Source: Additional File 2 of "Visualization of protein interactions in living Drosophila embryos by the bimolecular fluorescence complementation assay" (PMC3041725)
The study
The authors test whether bimolecular fluorescence complementation (BiFC) can be used in living Drosophila embryos. Two proteins each carry one half of the fluorescent protein Venus; fluorescence can form if the halves come together. The test pair is the Hox protein AbdominalA (AbdA) and its partner Extradenticle (Exd), both transcription factors.

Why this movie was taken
Venus needs time to mature, so embryos are held at 4°C, which stops development, before imaging; the standard hold is 28 h. This movie follows one such embryo afterwards. It expresses VC-AbdA and VN-Exd under the abdA-Gal4 driver, which reproduces the abdA expression pattern. Green is reconstituted Venus; embryos also have some background autofluorescence. Single panel, 53 frames, starting at stage 10. Venus was generally imaged on a confocal microscope. Frame interval, orientation and scale are not given, and no clock or scale bar is visible.

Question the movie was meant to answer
What happens to the embryo and to its green signal over time after the cold incubation?

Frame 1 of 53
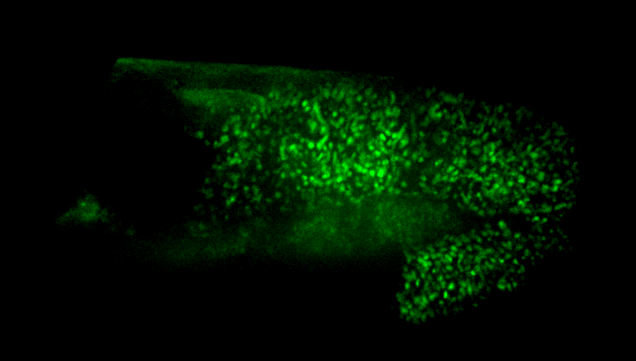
This embryo carries two transcription factors that regulate genes together: AbdA, a Hox protein that gives abdominal segments their identity, and Exd, a cofactor that helps Hox proteins bind selected DNA sites. Each is fused to half of Venus, so fluorescence reports that AbdA and Exd have come close enough for the halves to join; in other work that joining is practically irreversible (PMC6177257). The abdA-Gal4 driver restricts both fusions to the abdA domain. The cold hold stopped development while Venus matured, and the movie now tests whether morphogenesis resumes normally and how the signal fares.

At stage 10 the germ band, the future segmented body, is extended and bent around the posterior pole. The labelled tissue fits this. It most likely begins at a sharp, blunt border on the ventral trunk, the anterior limit of the abdA domain, rounds the posterior pole and folds forward over the dorsal side, where its looser caudal edge points toward the head. Venus is already abundant in many discrete, nucleus-sized spots, as expected for transcription factors in nuclei, and the anterior lacks such spots. The smooth, weaker glow between the two arms is probably amnioserosa and yolk; embryos with this driver show strong amnioserosa autofluorescence (PMC6177257). The faint patch in the head region is probably background too. A single frame cannot show whether development has restarted.

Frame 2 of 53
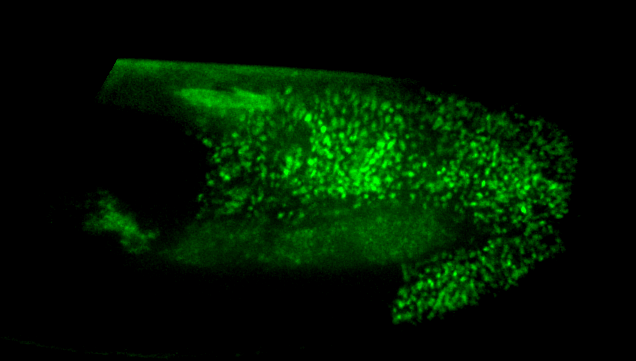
The germ band is still fully extended: its caudal end stays folded over the dorsal side, and the blunt anterior border of the abdA domain on the ventral trunk has barely moved, so retraction is not yet evident. The nuclei have nonetheless shifted relative to one another, and clusters near the caudal edge and along the dorsal arm have a new arrangement. This could mean that cells are moving again after the cold, although a slight roll of the embryo or a change in the optical plane would also reshuffle them.

Venus remains in nucleus-sized spots, the brightest about as strong as before, so existing AbdA–Exd complexes persist and no new domain has switched on. What brightens most is the smooth glow between the arms, the streak on the dorsal side ahead of the caudal edge and the head patch. Because this glow lacks nuclear spots and extends outside the abdA domain, it is probably autofluorescence from amnioserosa and yolk made more visible by imaging depth or settings, rather than new complex formation.

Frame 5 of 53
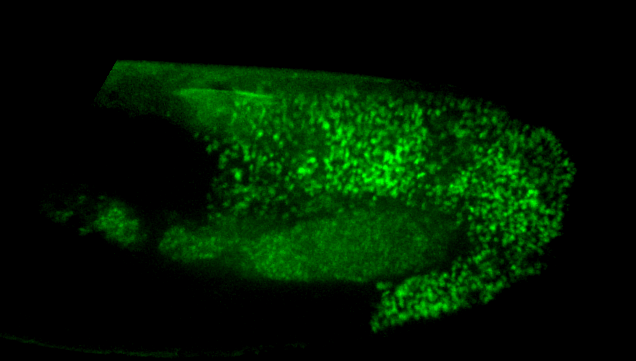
The germ band slides slowly along its own axis, in the direction of retraction. The blunt anterior border of the abdA domain creeps toward the head along the ventral side, while bright clusters of nuclei in the dorsal caudal arm drift toward the posterior bend. Opposite shifts in the two arms fit tissue moving around the posterior pole. The steps are small and the caudal edge itself has hardly moved, so a slight roll or a settling after the cold hold could still contribute; this supports restarted movement without proving it.

The smooth mass between the arms becomes brighter and more sharply outlined, with a lobe toward the head. Yolk shifting beneath the moving germ band is plausible, although a change in optical depth would look similar. Its glow remains diffuse. Venus stays in ventral and caudal nuclei at roughly the same strength, so the AbdA–Exd signal is carried along with its cells.

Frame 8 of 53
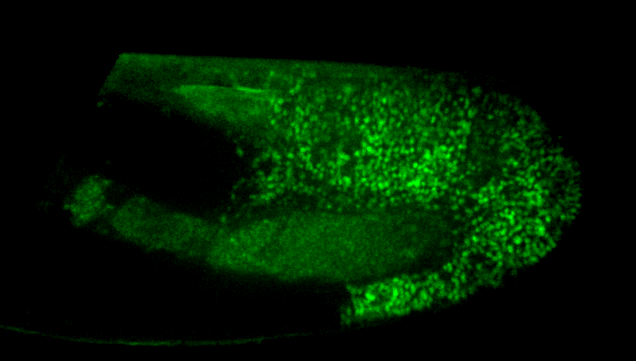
The germ band is beginning to retract, and the movement speeds up toward the end of this interval. The ventral border of the abdA domain advances farther toward the head while the dorsal caudal tissue, including its leading edge, shifts back toward the posterior bend. A roll about the long axis would not by itself carry the two arms in opposite lengthwise directions, so the cold-held tissue is probably moving again. In other embryos the amnioserosa pulls on the bend of the germ band to advance retraction (PMC9574642); no force or cell boundary is visible here.

The yolk mass extends toward the head, and the patch ahead of it moves the same way, so that patch is probably part of the yolk rather than separate head background. Yolk may be moving as the germ band changes shape around it.

Venus stays nuclear. The ventral border region looks brighter, probably because its nuclei pack more densely or enter the optical plane better. A weakly labelled band across the dorsal arm near the bend, now sharper-edged, travels with its neighbours, suggesting a feature of the tissue, perhaps a fold or weaker expression.

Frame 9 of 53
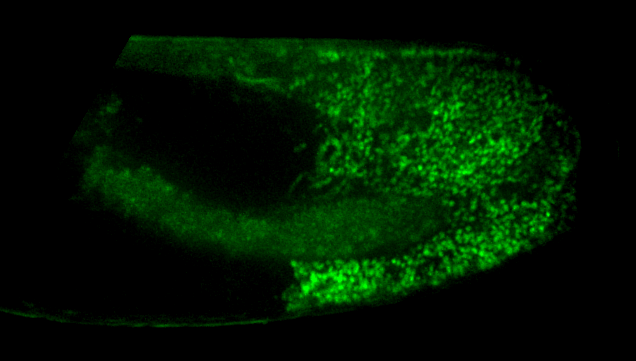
The germ band makes its largest step so far, and it is retraction: the anterior border of the abdA domain jumps toward the head along the ventral side, while the dorsal caudal tissue withdraws toward the posterior pole by a similar or slightly larger distance. The egg also shifts sideways in the field, but the pole stays at nearly the same lengthwise position, so drift cannot explain these opposite shifts. The step is about four times the preceding one. Release of strain built up during the cold, a normal surge of contractility or simply a longer gap between images could each explain this.

At the retreating caudal edge, Venus-positive nuclei now look drawn out, with a ring of them around a dark centre and thin strands ahead. Tissue there may be stretching as it is pulled back, or folding, though movement during the scan would also smear nuclei.

The yolk becomes one continuous curved mass reaching toward the head, strengthening the idea that the separate patch was yolk. Venus remains strong in ventral and caudal nuclei, so the complexes still travel with their cells.

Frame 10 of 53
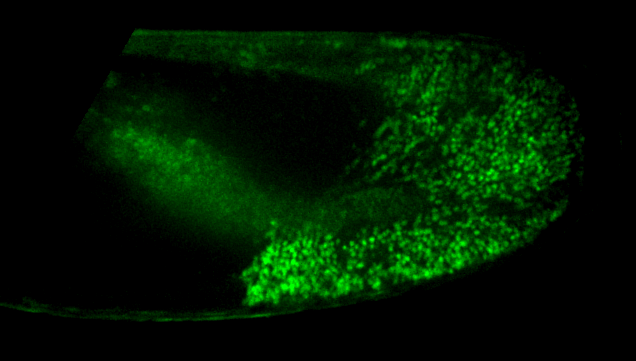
The germ band makes another large retraction step around the fixed posterior pole. The sharp, blunt anterior border of the abdA domain advances toward the head along the ventral side and the tissue behind it deepens, while the dorsal caudal edge gives up more ground toward the pole. Two large steps in a row in the same sense show a sustained movement rather than a single jerk, so development has very probably restarted after the cold hold.

Nuclei at the retreating edge form slanted, drawn-out rows instead of the earlier ring, as if that tissue is being stretched along the line of pull. This would fit an amnioserosa hauling the germ band back, as in other embryos (PMC9574642), but no amnioserosa cells can be made out here. The yolk dims between the arms and shifts forward and dorsally, away from the ventral trunk, probably displaced as the germ band moves. Venus stays bright and nuclear, so AbdA–Exd complexes persist as the tissue moves.

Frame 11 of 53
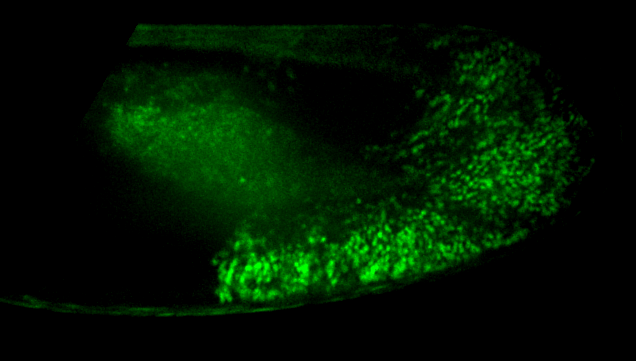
Germ band retraction continues, with a smaller step than the last two. The blunt anterior border of the abdA domain advances again toward the head along the ventral side, and the dorsal caudal tissue gives up more ground toward the posterior pole, while the pole itself moves little. In all, the border has covered about two thirds of its total advance since the first frame in just the last three steps.

The ventral trunk becomes longer and shallower, and its even carpet of nuclei breaks into clumps separated by darker gaps, with one ring around a dark centre near the border. Segmental furrows or tracheal pits could do this, but so could tissue moving through the optical plane. Nuclei around the posterior bend look drawn out, from tissue strain or movement during the scan.

The yolk glow broadens toward the dorsal side, probably as yolk shifts into space the caudal tissue is leaving. Venus stays bright in nuclei, so AbdA–Exd complexes move with their cells.

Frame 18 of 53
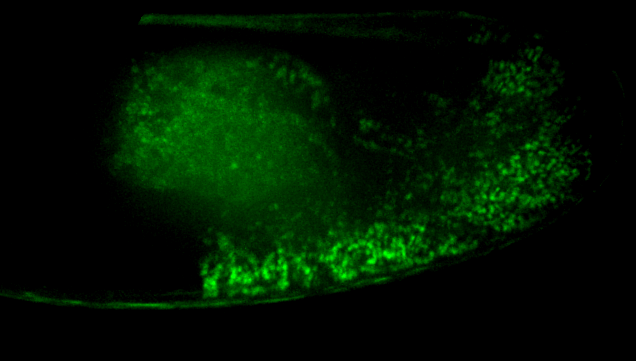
The germ band is now in the slower, later part of retraction. The ventral border of the AbdA domain creeps only slightly farther toward the head, while the dorsal caudal tissue draws back and thins near the posterior pole. Development has continued well past the first abrupt steps, which argues against a one-off release of strain after the cold.

The ventral trunk narrows, and its Venus-positive nuclei sort into upright columns with dark gaps that persist as the tissue moves. This favours real structure, probably segmental grooves, over a passing optical plane. A ring of nuclei farther back might surround an invagination such as a tracheal pit.

The yolk rounds into a compact mass. Nucleus-sized spots gradually appear on its posterior-dorsal rim, and a thin strand lies between yolk and hindmost tissue; these could be visceral mesoderm or gut-associated cells, but their identity is unproven. Venus stays nuclear, although posterior nuclei look somewhat dimmer, perhaps through bleaching, depth or dilution of complexes.

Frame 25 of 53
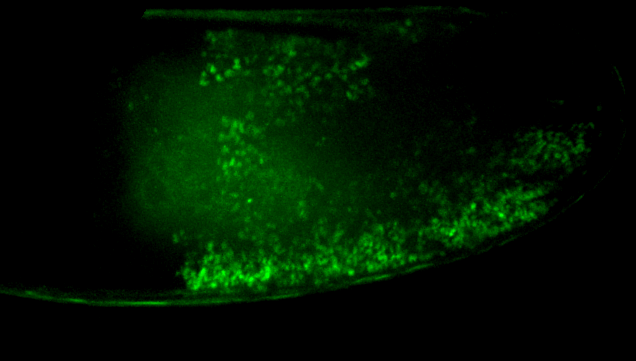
The germ band is finishing retraction. The last dorsal caudal tissue rounds the posterior pole toward the ventral side by about frame 23, then nearly stops, leaving posterior nuclei in two groups separated by a dark, perhaps furrow-like gap.

Venus-positive nuclei now spread over the dorsal side of the yolk as a sheet with a blunt anterior edge, close to the level of the ventral border. At the end, a column of nuclei emerges over the yolk at a similar level. One AbdA domain may therefore encircle the body, with the nuclei seen earlier on the yolk rim as the sheet's beginning. The flank column could be epidermis or visceral mesoderm around the midgut; in other embryos both express AbdA. The dorsal sheet could also include amnioserosa, which covers the yolk there after retraction in other embryos, though whether this driver labels it is unproven. Movement into the optical plane is likelier than new complexes forming so abruptly.

The yolk glow weakens, perhaps as tissue covers it. The ventral columns blur into a more even carpet, so my segmental-groove reading is less secure. Ventral Venus stays clearly nuclear but somewhat dimmer than during the fast phase of retraction, through bleaching, depth or dilution.

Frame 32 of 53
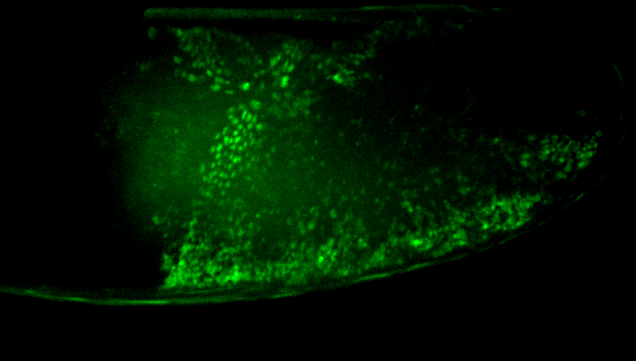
The anterior edge of the AbdA domain now becomes continuous down the flank, which strengthens the idea that one domain encircles the body after retraction. The column of Venus-positive nuclei over the yolk changes little at first, then from about frame 29 grows toward the ventral side into a slanting band of separate, evenly spaced nuclei. A thinner trail of nuclei rises from the ventral border to meet it. This regular, seemingly single-layered arrangement favours flank epidermis, though visceral mesoderm around the midgut is not excluded. The gradual spread is probably body wall bulging or moving into the optical plane, although rising Venus in these cells could contribute.

The ventral border and the dorsal sheet both creep toward the head, and the dorsal sheet splits into clumps around a notch, perhaps a fold or segmental groove. The hindmost nuclei spread apart. Venus remains sharply nuclear, so AbdA–Exd complexes persist as the tissue reshapes.

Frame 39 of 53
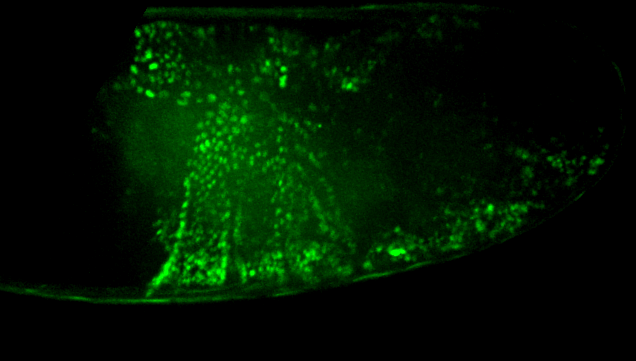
The trunk epidermis now shows clear segmental organisation, evidence that patterned morphogenesis continues after the cold hold. At the anterior AbdA border the trail of Venus-positive nuclei sharpens into a straight file from ventral side to flank by frame 33. A second file forms about one segment behind it by frame 35, and by frame 37 a faint companion row lies just across a narrow dark gap, with other rows fanning out farther back. Paired rows beside a gap probably mark a groove, which revives the segmental reading I had weakened. Parasegment or segment grooves are both possible: Hox domains begin at parasegment boundaries, which actomyosin tension straightens in other embryos, whereas deep segmental folds form a few cells behind these from stage 12 (PMC5964650).

Evenly spaced flank nuclei also spread backward, favouring epidermis over visceral mesoderm, although tissue entering the optical plane probably contributes. Change slows after frame 37.

The dorsal sheet's front advances toward the head until it is cut off by the edge of the recorded field, exposing larger, sparser nuclei, perhaps amnioserosa. Posterior nuclei become fewer, while ventral trunk nuclei brighten again, so uniform bleaching is not dominating.

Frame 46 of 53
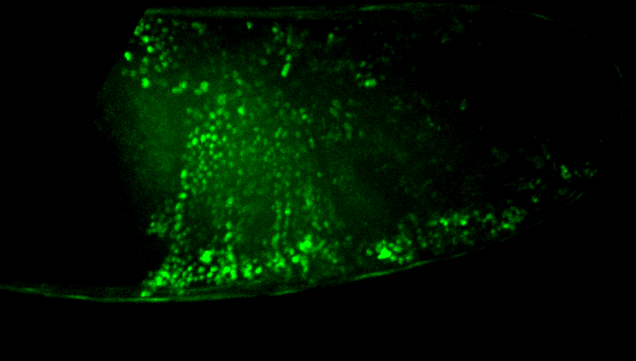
The trunk keeps its segmental pattern, and the pattern now repeats farther back. The file at the anterior AbdA border and the one behind it persist while a more posterior file straightens into a single row; it looks like a close pair only in frame 46 itself, so that doubling needs confirming. The files lie evenly apart, as expected of successive segments, so the groove reading gains support. Between them, ventrolateral Venus-positive nuclei thin out while the files remain. If the groove cells dip inward, an optical plane passing just beneath the surface epidermis would give this result; real loss of Venus there is less likely.

Near the ventral side, the border file's lower end loosens into a carpet of nuclei, and a compact bright body forms behind it from frame 41. Two similar bodies farther back already stood out, and all hold their places relative to the files. They may be clusters of deeper cells, perhaps in the developing nerve cord, but their identity is unproven.

In the interior behind the files, a dark oval bordered by diffuse, non-nuclear glow appears by about frames 42–44, probably gut or yolk. Posterior nuclei grow fewer. Elsewhere Venus stays nuclear and ventral nuclei stay bright, so AbdA–Exd complexes persist as morphogenesis slows to gradual refinement. The dorsal part of the anterior limit cannot be judged, because the recorded field ends there.

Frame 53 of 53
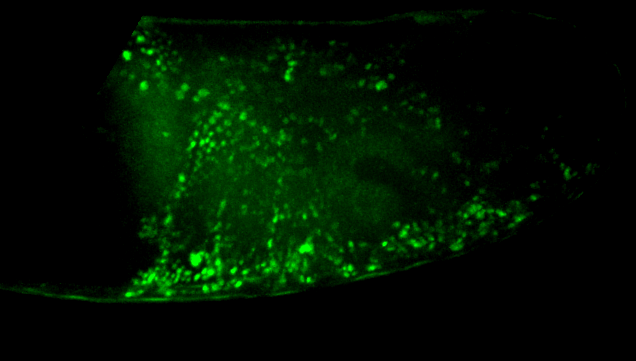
The segmented body wall holds its pattern to the end while deeper tissue becomes clearer. The three files of Venus-positive nuclei stay roughly one segment-width apart, and the close pair at the rear file is already a single row again at frame 47, so that doubling was momentary and not a stable two-sided groove. Nuclei between the files keep thinning, most clearly at frame 53. This fits furrow cells staying in an optical plane that now lies beneath the surrounding epidermis. Bleaching alone is a poor explanation, because ventral trunk nuclei do not dim.

Farther back, the dark oval in the interior sharpens and curves around a rounded, diffuse glow, as a gut tube and autofluorescent yolk might look. The rearmost compact ventral cluster gives way to a broader band of nuclei, through cell spreading or a plane change, whereas the two bright bodies ahead of it stay in place.

Overall, this embryo resumed morphogenesis after the cold: its germ band retracted and its trunk segmented. Nuclear Venus persisted throughout, behind an anterior limit that stays sharp on the ventral side and flank. Because reconstituted Venus is long-lived, persistence alone cannot show whether new AbdA–Exd complexes kept forming.

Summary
AbdA and Exd act together in nuclei to regulate genes. Each carries half of Venus, so nuclear fluorescence reports that they came close enough for the halves to join, and the driver confines this to the abdA domain. At frame 1 the germ band is extended around the posterior pole and its nuclei already carry Venus. Retraction starts slowly (frames 2–8): the blunt anterior border of the domain advances along the ventral side while the dorsal caudal tissue drifts back. It surges in frames 9–11, when about two thirds of the border's advance up to frame 23 takes place, then slows by frame 18 and is nearly complete by about frame 23. Labelled nuclei then appear over the flank (frames 25–32), and straight files about one segment apart form from about frame 33. By frame 53 the files persist while nuclei between them are sparser, most likely through a changing optical plane. No clock is given, so real rates are unknown.

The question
The movie answers this partly. Development clearly resumes after the cold: the germ band retracts (frames 2–23), and the trunk then appears segmented (frames 33–53). Venus is present from frame 1 and stays in nuclei to frame 53, moving with its cells behind a sharp anterior border on the ventral side and flank; dorsally the recorded field cuts the tissue off from about frame 36. The signal's amount changes unevenly. Posterior labelled nuclei become much fewer, whereas ventral trunk nuclei dim by about a third during later retraction and then recover, so uniform bleaching does not explain the pattern; depth, dilution and new complexes cannot be separated. Complementation is practically irreversible in other work (PMC6177257), so persistence may reflect old complexes rather than continuing interaction. With one embryo, no unchilled control and no hatching shown, the movie cannot establish fully normal development or the interaction's specificity.

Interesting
First, retraction is uneven: slow to frame 8, then a surge in frames 9–11. Cold-held tissue may recover contractility late and then release strain, this may be normal pacing, or the images may be spaced unevenly there. The uneven movement per frame is clear, its cause a guess. Timed imaging of chilled and unchilled siblings with a membrane marker would test it.

Second, files of Venus-positive nuclei persist at segment-like spacing while nuclei between them thin (frames 39–53). They could be groove cells lying deeper than their neighbours, or cells with more complex. I am moderately confident that they repeat once per segment, but not whether they mark parasegment boundaries, where Hox domains begin, or the segmental folds that form just behind them (PMC5964650). Engrailed co-labelling and full z-stacks, with a nuclear reporter under the same driver, would decide this and separate depth from Venus level.

Third, a few unusually large, bright bodies near the ventral side appear between frames 35 and 41, and two of them hold their places beside the files to frame 53. They could be clusters of deeper cells such as neural ones, or macrophages that engulfed dying cells containing stable Venus; staying put argues somewhat against wandering macrophages. My confidence is low. Macrophage and cleaved-caspase markers, plus tissue-specific nuclear markers, would identify them.

